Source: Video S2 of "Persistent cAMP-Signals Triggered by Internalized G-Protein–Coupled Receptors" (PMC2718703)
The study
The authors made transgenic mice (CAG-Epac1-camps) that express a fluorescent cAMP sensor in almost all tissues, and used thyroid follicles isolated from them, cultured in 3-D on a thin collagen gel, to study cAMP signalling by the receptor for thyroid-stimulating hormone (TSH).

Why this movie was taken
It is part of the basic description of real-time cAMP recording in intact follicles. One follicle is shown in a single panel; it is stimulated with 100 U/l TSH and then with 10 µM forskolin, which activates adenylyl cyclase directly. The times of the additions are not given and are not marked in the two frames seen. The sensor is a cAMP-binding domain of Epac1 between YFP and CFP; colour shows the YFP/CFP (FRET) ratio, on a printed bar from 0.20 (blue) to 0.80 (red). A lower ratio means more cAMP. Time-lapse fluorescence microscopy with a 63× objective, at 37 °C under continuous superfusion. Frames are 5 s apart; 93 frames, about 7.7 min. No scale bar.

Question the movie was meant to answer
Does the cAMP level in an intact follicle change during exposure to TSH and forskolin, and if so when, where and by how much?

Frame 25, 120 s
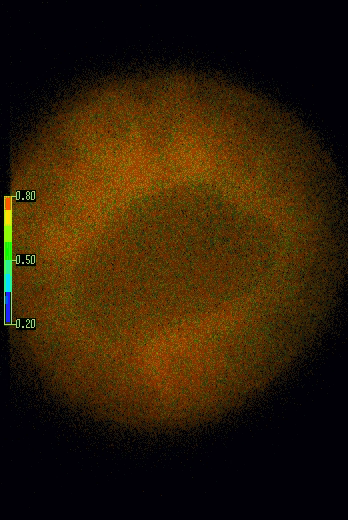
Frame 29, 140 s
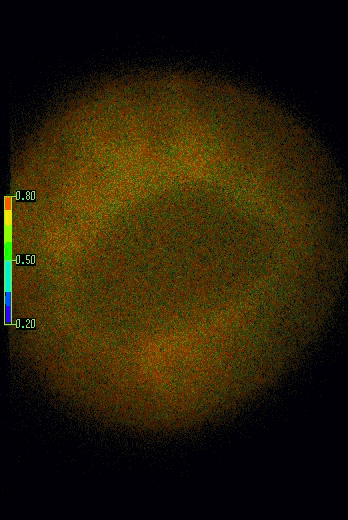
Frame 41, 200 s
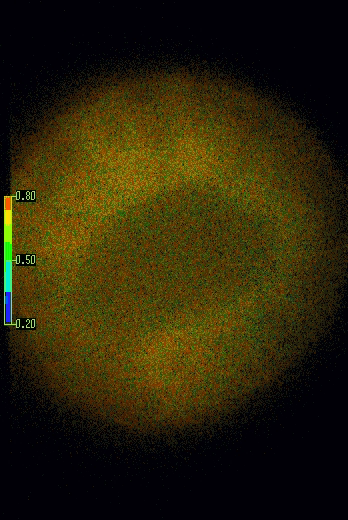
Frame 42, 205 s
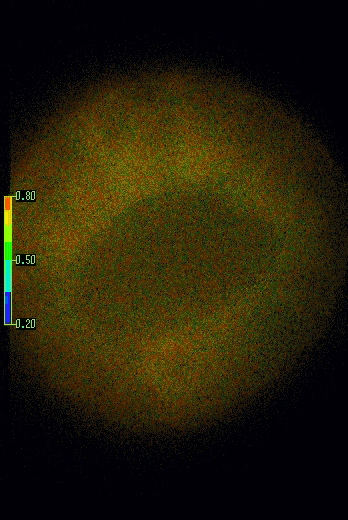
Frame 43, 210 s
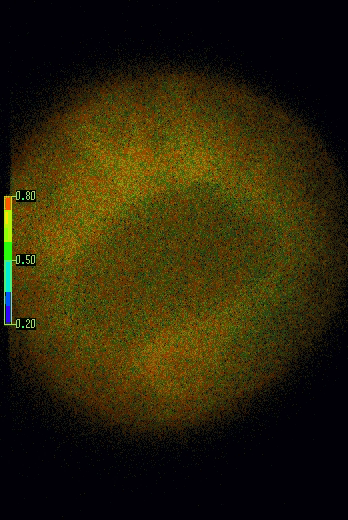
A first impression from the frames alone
One patch of thyrocytes responds weakly to the first stimulus but fully to the second. Seen: the patch starts level with the wall above, falls later, holds a higher ratio through the whole first plateau, then matches or slightly passes the wall above after the second step. Established: forskolin acts on adenylyl cyclase directly, so it bypasses the TSH receptor. Inference: if the steps are TSH and then forskolin, sensor and cyclase work in this cell or small group, and its deficit probably lies in receptor number, hormone access (gel side) or receptor-Gs coupling. Faster phosphodiesterase breakdown is a weaker alternative, since forskolin could override it. Neighbouring thyrocytes would then hold different cAMP levels, so gap-junction exchange would not equalise them within two and a half minutes. Two cautions: the resting ratio is clipped at the top of the scale, so the patch may have started higher, and sensor saturation in the second step could hide a remaining difference. cAMP buffering by abundant sensor could slow the rise but should not by itself lower a steady free cAMP level.

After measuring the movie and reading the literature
One thyroid patch gains unusually much from forskolin
In one living mouse thyroid follicle, one patch about the size of a cell got a smaller share of its final cAMP signal from thyroid-stimulating hormone, and a larger share from forskolin, than the rest of the wall; whether its hormone response is weak or its forskolin response strong cannot be settled.

Thyroid cells raise cAMP when TSH binds its receptor. This follicle received TSH, then forskolin with TSH still present (Fig 4B). The reader saw a patch below the lumen answer TSH weakly and forskolin fully, compared with the wall above.

First, what goes against the claim. Taken alone, the patch's TSH step is ordinary: 0.121, with three of 18 wall sectors lower, all in the lower wall. After correction for brightness, or basal colour, or brightness, position and basal colour together, it is only 0.5-1.7 SD low; brightness and position alone give 3.3 SD. A later fall is weak too (t85 z=-0.6).

What holds is the balance between the two steps. In 1 patch of 1 follicle, forskolin adds 0.059 and TSH supplies 67% of the final span. None of 116 distant tiles has as large a second step (maximum 0.046) or as low a TSH share (minimum 0.695, against at most 0.690 in the core). The result survives five regressions. Against the wall above, the patch rests level (+0.006), lags on the TSH plateau (-0.019 to -0.020) and finishes level (+0.006). So the reader's comparison is correct. The patch barely moves, and distant areas of the same plateau colour or brightness lack the large second step. Nearby tiles share it, through blur or because more than one cell is involved.

The cause is untested. Weaker receptor-level drive remains the leading single idea, because patch and wall above begin and end together. A stronger forskolin response fits almost as well, since the second step is the clearest outlier. Faster breakdown of cAMP, a non-thyrocyte, and poorer hormone access low in the follicle, where TSH share falls gradually, are not excluded. Out-of-focus light is about 70% as strong as the patch and may hide a larger single-cell difference. It also makes any reading about gap junctions unsafe.

The paper prints the orange patch in Fig 4A without comment and plots one trace. Its other follicle figures (Figs 5, 6, 13, S2, S8) show no per-cell responses. Fig S4 shows uneven labelled TSH between cells of another follicle. The nearest opened paper uses isolated cells from the same mouse and the same TSH-forskolin normalisation, without an intact follicle. Unequal TSHR transcripts are known in human thyrocytes. This would be a live, local example of known heterogeneity, from one patch. Raw channels per cell, more follicles, forskolin alone and receptor staining would decide it.

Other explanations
1. Stronger forskolin response (more or differently regulated cyclase, more synergy with Gs), TSH response normal: about 20%. For: second step is the strongest outlier (z +3.3 to +6.5), TSH step mostly ordinary; with brightness, position and basal colour removed, the forskolin level is high (z +2.7). Against: under brightness alone the forskolin level is ordinary (z 0.0) and the final level matches the wall above.
2. Faster phosphodiesterase breakdown, partly overridden by forskolin: about 12%. For: IBMX after TSH washout gives a large drop in Fig 6A. Against: it should also lower the forskolin level unless the sensor saturates; another follicle fell to about 0.805 (Fig 6A), below 0.837 here, so the floor was probably not reached.
3. Non-thyrocyte such as a C cell, overlaid by responsive thyrocytes: about 8%. For: bright, compact. Against: it borders the lumen; no marker.
4. Hormone access on the gel or contact side: about 8%. For: TSH share falls from top to bottom outside the patch (rho -0.70) and lower-wall TSH steps are the smallest. Against: flat plateau, and a compact excess on top of the gradient.
5. Optical or display artefact (out-of-focus mix, clipping, background, movement): about 12%. A hidden higher resting ratio could raise the patch's TSH step, but to bring its share to 0.80 would need a span about 1.6 times its neighbours (inference). Fixed background scales both steps together. Movement and brightness fail.
6. Sensor buffering can slow a rise but not lower a steady level; brightness does not predict share elsewhere (wall rho +0.05).

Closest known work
Nearest: PMC5585343 (opened): primary mouse thyroid cells from the same sensor mouse, TSH then forskolin, normalised to the forskolin maximum. Same assay; averaged cells, not an intact follicle; no heterogeneity in the passages read. Left as new: a local difference in the TSH-to-forskolin share inside one living follicle.
PMC2718703 (source, opened): same recording, whole-follicle trace.
PMC12917210 (opened): human paediatric single-nucleus RNA; TSHR varies, with numerous cells showing very little or none; cites zebrafish thyrocyte heterogeneity. No signalling.
PMC7203478 (opened): human thyrocyte cultures, low TSHR in vitro, variable TSH-cAMP dose behaviour between cultures, not neighbouring cells.
PMC8198332 (opened): TSHR localisation in mouse; no cell-to-cell result in passages read.
PMC3849486 (opened): Cx26 but not Cx43 or Cx32 evens out cAMP in HeLa cells; bears on coupling, not thyroid.
Older thyrocyte heterogeneity work (Studer and colleagues): recalled, not checked.

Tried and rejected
Drift, brightness, display nonlinearity and slow hormone arrival do not explain the large second step. Withdrawn from my first version: that matched areas never take so large a step (true of distant tiles only; near tiles reach 0.057), and that weak TSH drive is clearly favoured. Delay: not kept as a finding (t85 z=-0.6). 'Slightly passes the wall above' is +0.006, the same offset as at rest, not an overshoot. Gap-junction inference: untested, because blur gives the same smooth border (share 0.66 at the centre to 0.74 at 60-75 px). Per-pixel brightness falls more at forskolin in the patch (0.89 against 0.94) but is not independent of hue.

